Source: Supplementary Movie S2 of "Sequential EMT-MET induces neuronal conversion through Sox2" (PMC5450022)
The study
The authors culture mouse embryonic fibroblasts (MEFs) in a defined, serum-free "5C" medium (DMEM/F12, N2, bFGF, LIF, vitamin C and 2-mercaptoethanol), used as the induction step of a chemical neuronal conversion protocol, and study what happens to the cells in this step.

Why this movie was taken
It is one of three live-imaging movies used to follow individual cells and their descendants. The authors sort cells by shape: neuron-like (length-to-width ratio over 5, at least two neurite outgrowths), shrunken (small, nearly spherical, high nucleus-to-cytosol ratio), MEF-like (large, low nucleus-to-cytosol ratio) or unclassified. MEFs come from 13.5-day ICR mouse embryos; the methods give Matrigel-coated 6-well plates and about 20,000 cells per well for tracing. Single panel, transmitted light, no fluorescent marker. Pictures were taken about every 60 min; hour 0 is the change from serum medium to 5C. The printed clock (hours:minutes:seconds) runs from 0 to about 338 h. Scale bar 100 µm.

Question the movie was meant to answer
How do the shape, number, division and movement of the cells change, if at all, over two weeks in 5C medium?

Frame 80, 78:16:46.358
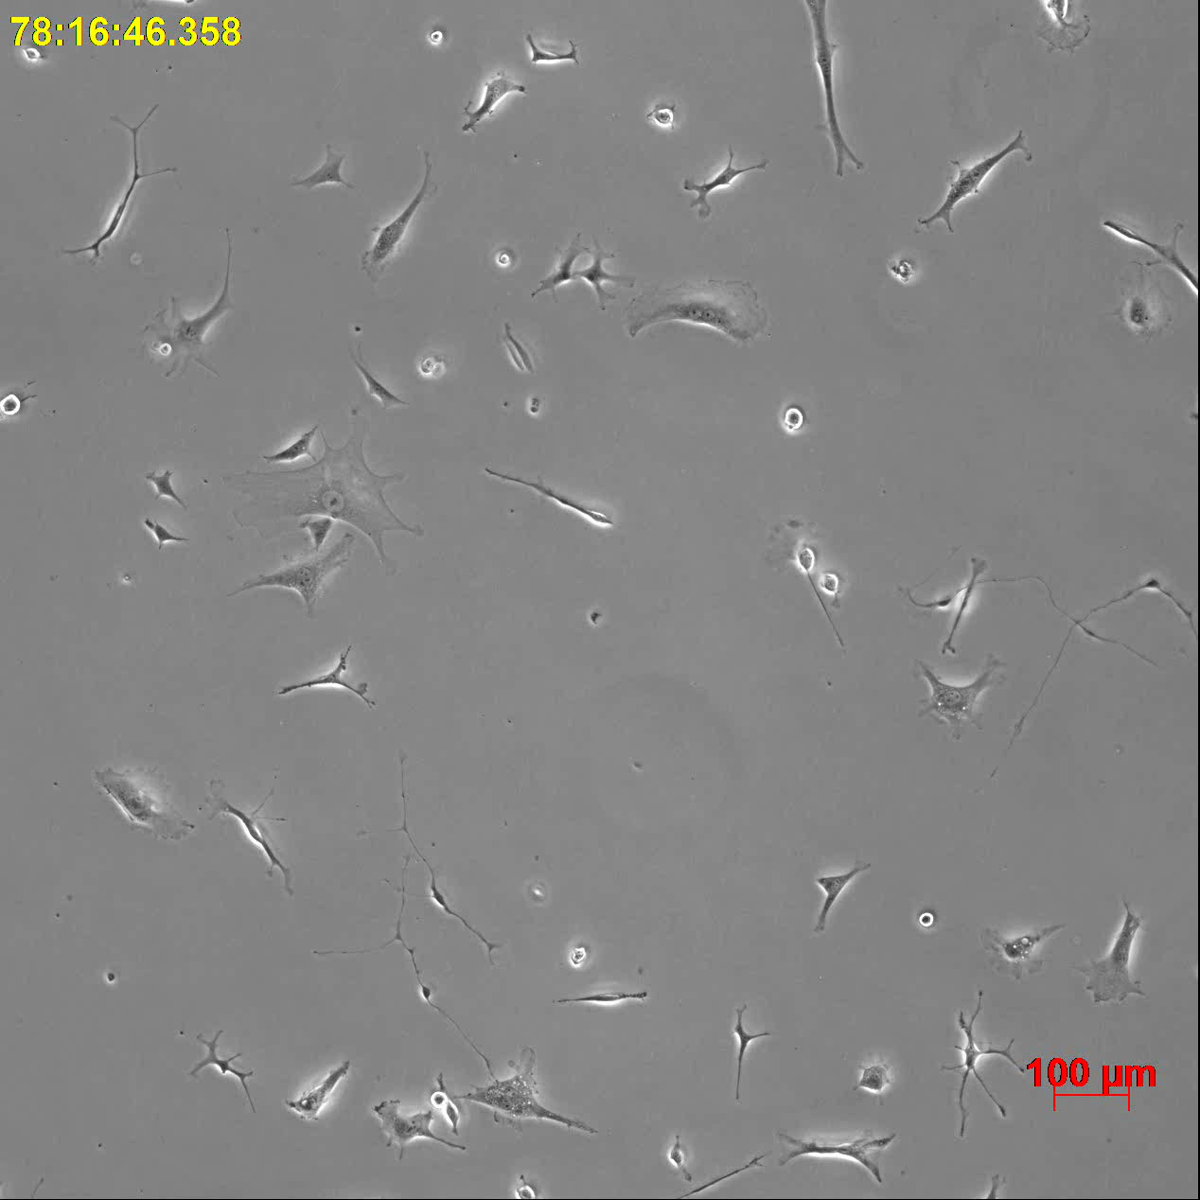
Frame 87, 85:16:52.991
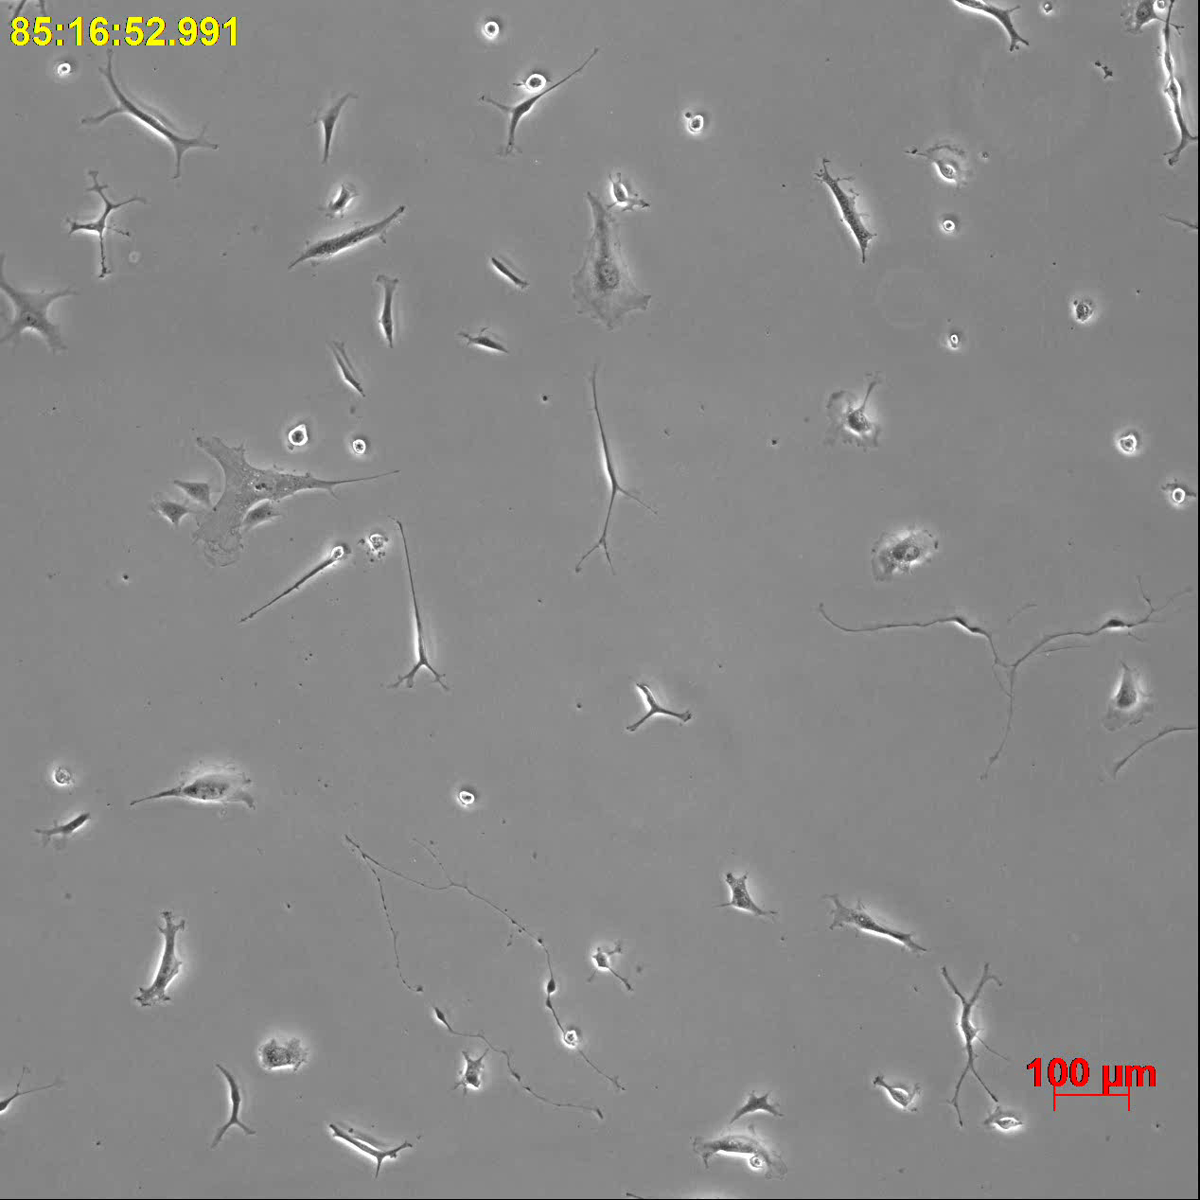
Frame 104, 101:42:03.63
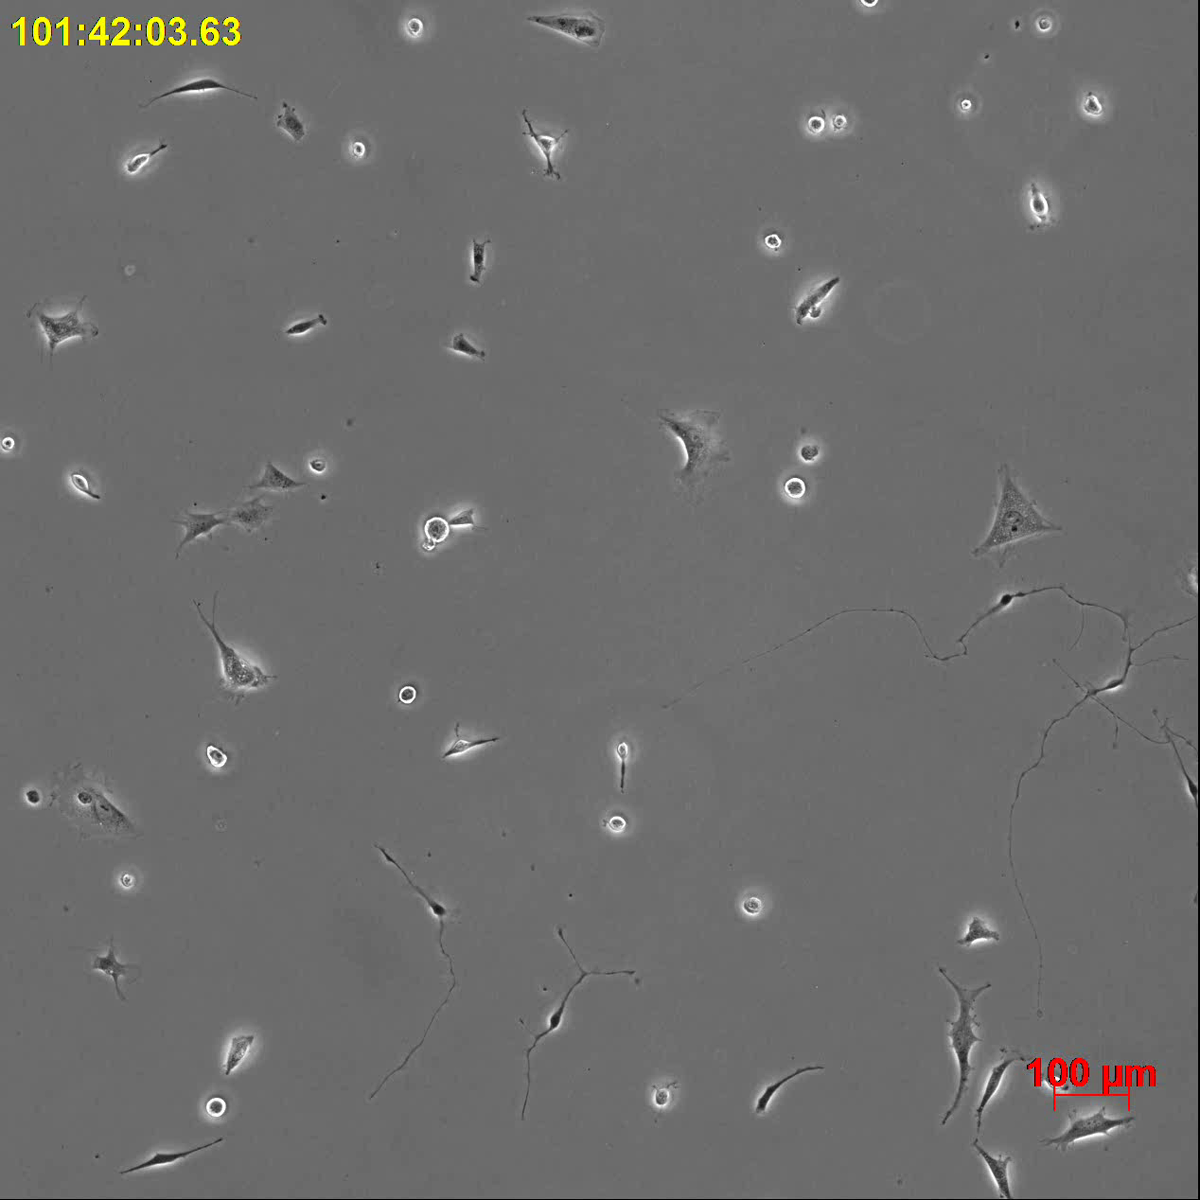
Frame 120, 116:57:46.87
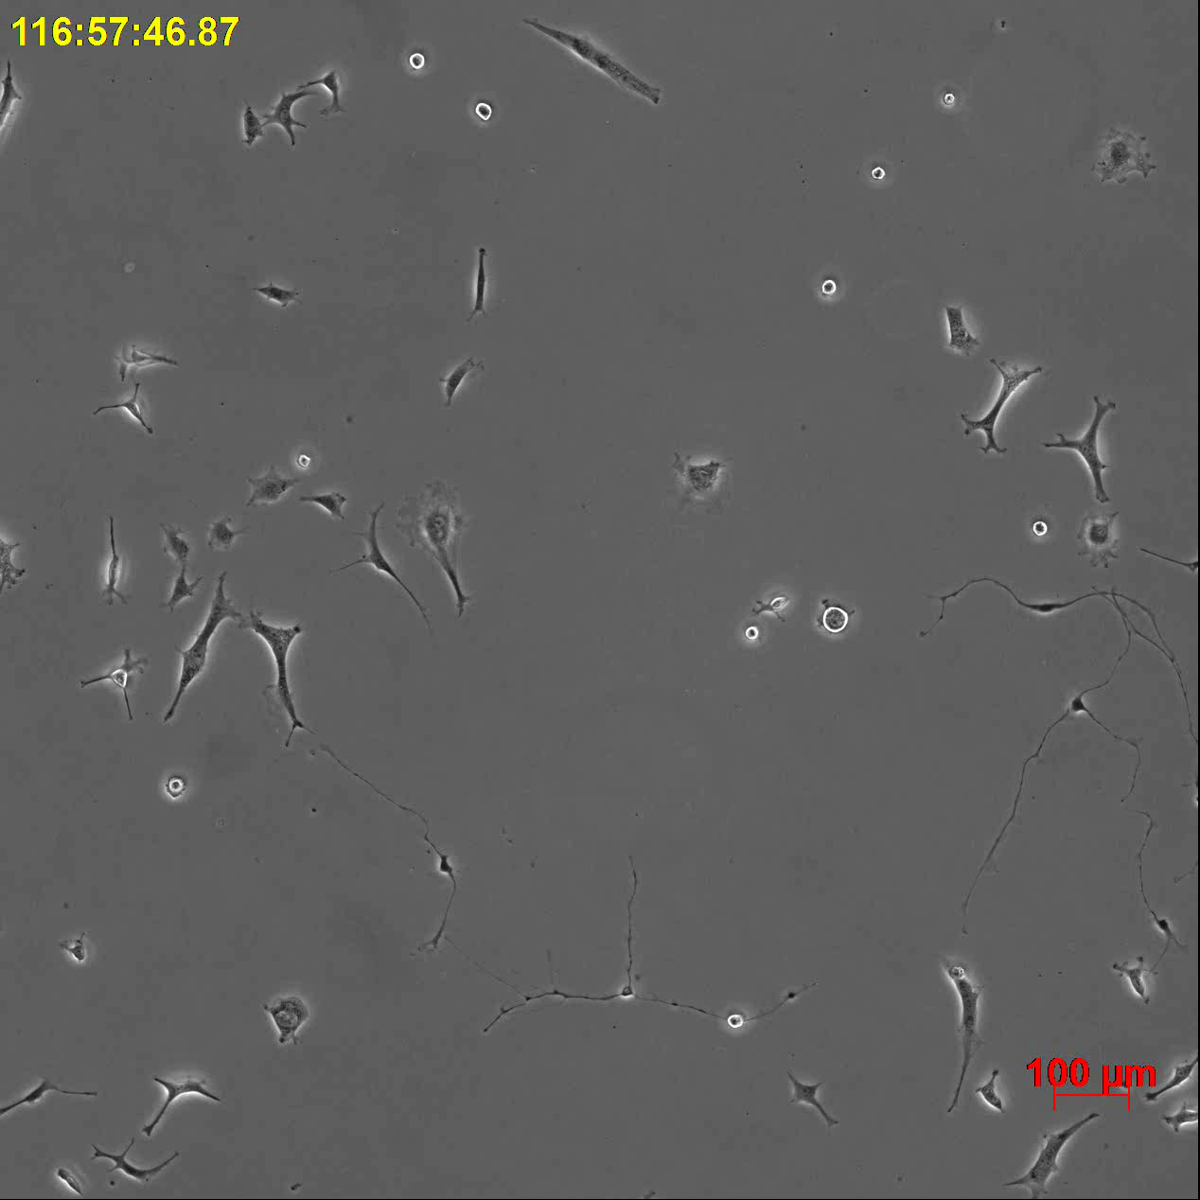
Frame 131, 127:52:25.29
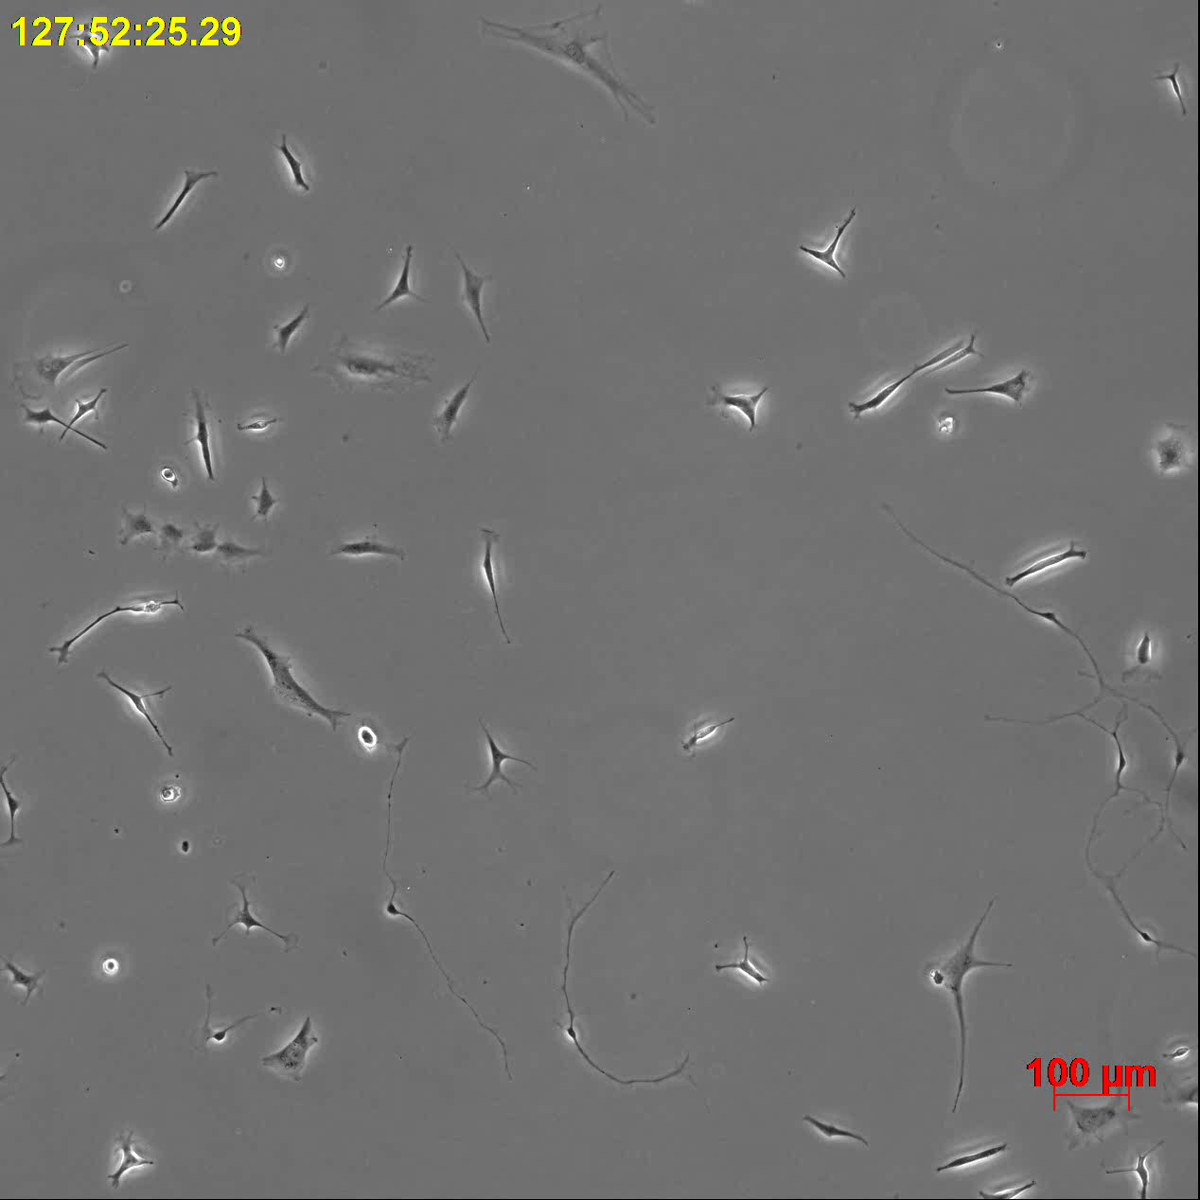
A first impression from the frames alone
Nearly all visible growth may come from one rare, already small founder. The frames show one small cell replaced by two at about 63 h, then a patch of 3 cells (78 h), 6 (118 h), about 10 (135 h), more than 20 (192 h), about 100 (268 h) and roughly 300-350 (338 h). Attached numbers elsewhere level off from about 57 to 128 h. Sustained focal doubling among mostly non-expanding neighbours suggests a minority cell type with lasting proliferative capacity, not a general fibroblast response. The founder is already small when first recognised, so no broad fibroblast is seen shrinking into it. Some immigration is visible, so pure clonality is inference.

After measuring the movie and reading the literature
One cell founds the compact patch; already traced
In one field of view, at least 8 of the 10 cells in a young patch descend from one ordinary-sized cell by divisions that were followed hour by hour, the patch later grows to roughly 300 small cells, and the paper's own supplement already shows this same family being traced.

What fails comes first. The patch does not hold nearly all growth: 328 of 609 final detections (54%) fall in it, by a rough detector, and a spindle and neuron-like network outside it also grew. The founder is not notably small; it sits near the middle of its field's size range at 56-58 h. It cannot be followed back before about 54 h, where it could be one of several cells, including a daughter of an earlier division. The lineage was not followed beyond frame 150, so the origin of the whole final sheet is inferred.

What holds is a real family. At about 63 h a rounded pair beside a broad flat fibroblast separates into two small cells. One divides at about 77 h. One of the three walks away and returns. Two more divisions give five relatives. A sixth cell then appears where a bright rounded cell had just been seen, so it may be a daughter or an arrival. Three more divisions and one unexplained appearance bring the patch to ten at frame 139. Eight of ten are therefore tied to the founder by divisions that I followed, and two are unresolved. Later counts fit a steady doubling time of 37-40 h up to roughly 300 cells. Division alone is enough, so most of the sheet is probably one family, but strict clonality is about even odds.

The other two movies show focal outgrowths too, of spindle cells and of spread cells, but I did not trace founders there. One founder in one movie cannot say how rare such cells are.

The source paper already has this. Supplementary Figure 3a, Sample 1, shows this same family from 56 to 224 h. Panel b gives about 95% of shrunken cells to high-mitosis founders, Figure 2i draws the expansion from few cells, the text says that the more numerous low-mitosis converts contribute less, and Figure 2c gives a similar doubling time. Figure 1 adds only total growth.

The open question is whether the founder was a distinct cell type from the start or a fibroblast that changed after dividing, as the authors read it. Phase contrast cannot tell. Genetic work in skin MEF cultures found rare neural-crest precursors behind most induced neurons (PMC11589197), so even the bolder idea is in print for a related system. Barcodes or crest markers before 5C would test it here. The finding is confirmed in outline, overstated in extent, and already reported.

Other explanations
1) Many unrelated cells gather. For: 2 of 10 early cells unresolved, migrants visit (frames 105, 120), open left edge. Against: 8 of 10 traced, and steady doubling accounts for the number. As the main source of the sheet, about 12%.
2) An ordinary fibroblast changes state after a division: a rare event, not a rare type (the authors' reading, 'after a particular round of mitosis', S3a). For: middling founder size, and a possible earlier division at frames 48-49. Against: nothing decisive. About 50%.
3) A neural-crest or epithelial-like progenitor already in the culture. For: polygonal sheet; crest-derived cells and precursors exist in skin MEF cultures. Against: no marker, founder not distinctive. About 30%, within the pre-existing-type reading.
4) Splice or drift artefact: rejected.

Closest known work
Nearest: PMC5450022 (source; opened in passages, figures, supplement): same movie, same lineage, same conclusion that few high-mitosis founders give most shrunken cells, read as converted MEFs. Left as new here: only the hourly division times, the 2 of 10 unresolved cells, and the founder's ordinary size; no new biology.
PMC11589197 (opened, passages): genetic marking and ablation show that rare proliferating neural-crest precursors in mouse skin 'MEF' cultures give most BAM-induced neurons. Same rare-founder idea; differs in using transcription factors, markers and neurons as the end point.
PMC5347899 and PMC4810742 (search abstracts only, not opened): MEFs to neural-crest-like cells by small molecules or factors; background.

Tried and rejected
Immigration as the origin of the third cell at 103 h: rejected, it is a returning sister. Immigration of the sixth cell (frame 121) and tenth cell (frame 139): could not be rejected. Founder before frame 54: ambiguous. First spot detector gave 84-1080 hits on processes and halos and was discarded; the second is only a rough guide. Founder area at frames 63 and 67 failed. Jump at frame 130: false.

